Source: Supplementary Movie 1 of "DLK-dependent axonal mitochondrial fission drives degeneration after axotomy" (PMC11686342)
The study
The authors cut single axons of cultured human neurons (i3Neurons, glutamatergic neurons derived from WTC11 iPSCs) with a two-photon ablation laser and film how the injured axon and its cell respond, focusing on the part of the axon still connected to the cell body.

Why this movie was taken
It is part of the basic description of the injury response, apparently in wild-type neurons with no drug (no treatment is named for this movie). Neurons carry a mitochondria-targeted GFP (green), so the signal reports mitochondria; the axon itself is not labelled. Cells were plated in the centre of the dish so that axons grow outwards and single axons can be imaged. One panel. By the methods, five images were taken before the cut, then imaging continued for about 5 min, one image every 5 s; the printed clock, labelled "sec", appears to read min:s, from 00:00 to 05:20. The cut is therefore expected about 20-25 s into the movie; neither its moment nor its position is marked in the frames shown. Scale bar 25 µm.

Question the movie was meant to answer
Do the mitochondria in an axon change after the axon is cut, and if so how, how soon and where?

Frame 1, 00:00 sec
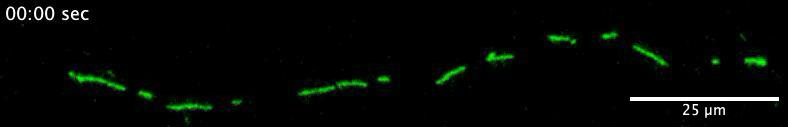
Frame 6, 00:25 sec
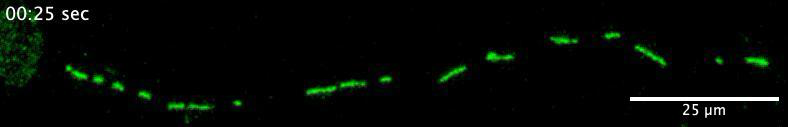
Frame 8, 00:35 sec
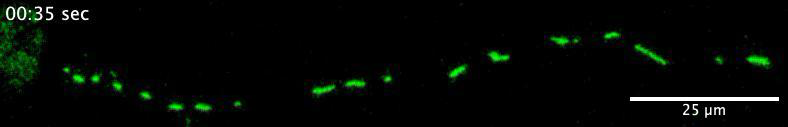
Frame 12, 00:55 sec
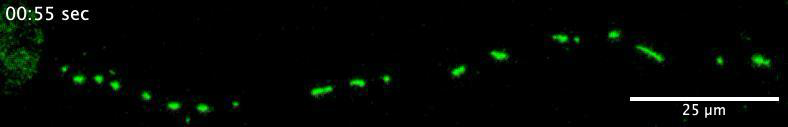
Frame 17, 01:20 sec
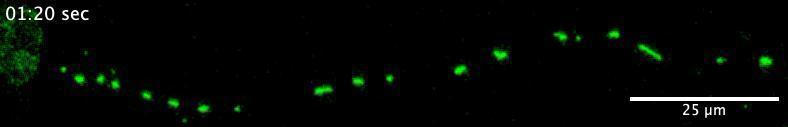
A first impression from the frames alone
Mitochondria remodel in outward order within about 20 s, and the visible front seems to slow. Seen: shapes hold to 00:20. At 00:25 the two mitochondria within about 30 µm of the mark have divided or nearly so, and the pair near 50 µm shortens. Rods at 65-90 µm shorten by 00:30-00:35, and the far end by about 00:45. Established: an opened axon admits calcium, and calcium can constrict or fragment mitochondria. Inference: the companion calcium recording rises along its whole field within one 5 s step, so the order may reflect a dose-dependent delay inside each mitochondrion rather than a travelling front. Distance is confounded with size here, because the longest bodies lie nearest the cut. One axon at 5 s sampling cannot settle this.

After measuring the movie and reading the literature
Mitochondria nearest an axon cut react first
In three laser-cut human axons, most mitochondria within about 100 micrometres of the cut (21 of 24) began to shorten or split within about five seconds, while most of those farther out (9 of 11) started roughly 7 to 50 seconds after the cut; why they wait is untested.

When an axon is cut, calcium enters and its mitochondria shorten or divide. Do they respond in order of distance from the wound, and does that order mean a slowing front?

What did not hold: a smooth outward order is not resolved within 100 um, and slowing is not shown. In the main movie, early shrinkage inside 100 um has no clear order (rho -0.27, p 0.42), and fitted lags there span 0-3 s, below the 5 s sampling. A quadratic front fits barely better than a line.

What holds is near before far. The cut falls between frames 5 and 6, without drift. In the main movie 11 of 11 mitochondria out to 96 um start promptly; 3 of 4 beyond 100 um start 7-18 s late. Over three control axons, 21 of 24 near bodies are prompt and 9 of 11 far ones late; 7 of 11 have a lower fit bound above 5 s. The 100 um split was chosen after seeing the data. Without it, distance predicts lag after length is removed (mean partial rho 0.65, stratified permutation p 0.0006). Results depend on method: half-change time in the main movie gives p 0.13, parent-rod lengths give p 0.043, and Movie 11 loses the trend at one threshold. In Movie 4 starting length predicts lag better than distance, so size matters in some axons. Clear separation occurs only within about 60 um; farther bodies just shorten.

The cause is untested. In the one calcium movie opened, all seven positions rise in the same frame, so late bodies are unlikely to be waiting for bulk calcium. Brightness does not fall steadily with distance either, so a dose gradient is not seen, though dye saturation could hide it. In one BAPTA axon, bodies within 25 um still shorten at once and those at 37-59 um lag 17-37 s, as a calcium-limited range would predict, but heat or recoil could explain the nearest ones. Kedra et al. report that shortening needs the uniporter and that matrix calcium climbs over minutes: a plausible delay, not a demonstrated one.

The paper reports onset within 5 s and a retrograde wave in 100 um, 10 min bins. Figs 1, 2, 7 and Sup Figs 1, 2 show no per-mitochondrion onset against distance in seconds. A fast-then-slow pair of regimes is possible, but Movie 6 does not slow between 10 and 20 min. I score this a finer-grained case of a known wave.

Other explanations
Starting length rather than distance (about 15% as main cause): in main, length does not predict lag (rho -0.28 to 0.04 by threshold; -0.29 with parent-rod lengths). AGAINST my reading: in Movie 4 length predicts lag better (rho 0.92) than distance does (0.69; 0.69 also after removing length, but p 0.06-0.11 at two other thresholds).
Travelling or diffusive calcium front (about 15%): d^2 beats d only slightly (R2 0.66 v 0.55 main, 0.54 v 0.50 Movie 4, 0.56 v 0.52 Movie 11; Movie 11 reverses at the top threshold), undecided; calcium in Movie 2 shows no 7-30 s lag.
Laser heat or recoil (about 10% for the order): could explain prompt change within ~25 um in BAPTA, where the near axon recoils; hard to extend to 50-100 um; no off-target control.
Artefact (<5%): flat baselines, no lateral drift, gaps physically open, order repeats with the cut at three different image edges.

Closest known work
Nearest: PMC11686342 (source, passages and figures opened): same retrograde order, in 100 um / 10 min bins. PMC9915495 (its preprint, passages opened): same statements. PMC8209475 (Kedra 2021, passages opened): axotomy shortens axonal mitochondria via Drp1; length by distance in rat spinal axons from 2 h; in culture, shortening by 30 min needs the calcium uniporter, and matrix calcium climbs over 15 min. Left as new: onset per mitochondrion against distance in seconds within ~140 um, with a length control. Reviews PMC9389222, PMC7982458: search hits only, not opened.

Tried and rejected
Automatic length windows: distance v. half-change rho 0.46, p 0.07. Hand windows, half-change: main rho 0.41, p 0.13, partial p 0.059; bodies >2.5 um 0.70, p 0.016. First lag fit had a bug returning zero for all, fixed in a check. Movie 11 at the highest threshold: lag rho 0.34, p 0.34; its early-shrinkage rho -0.55, p 0.10. Near-only lag order not significant in Movies 4 and 11 (p 0.19, 0.22). Lag medians in a check were retyped from rounded a check output.

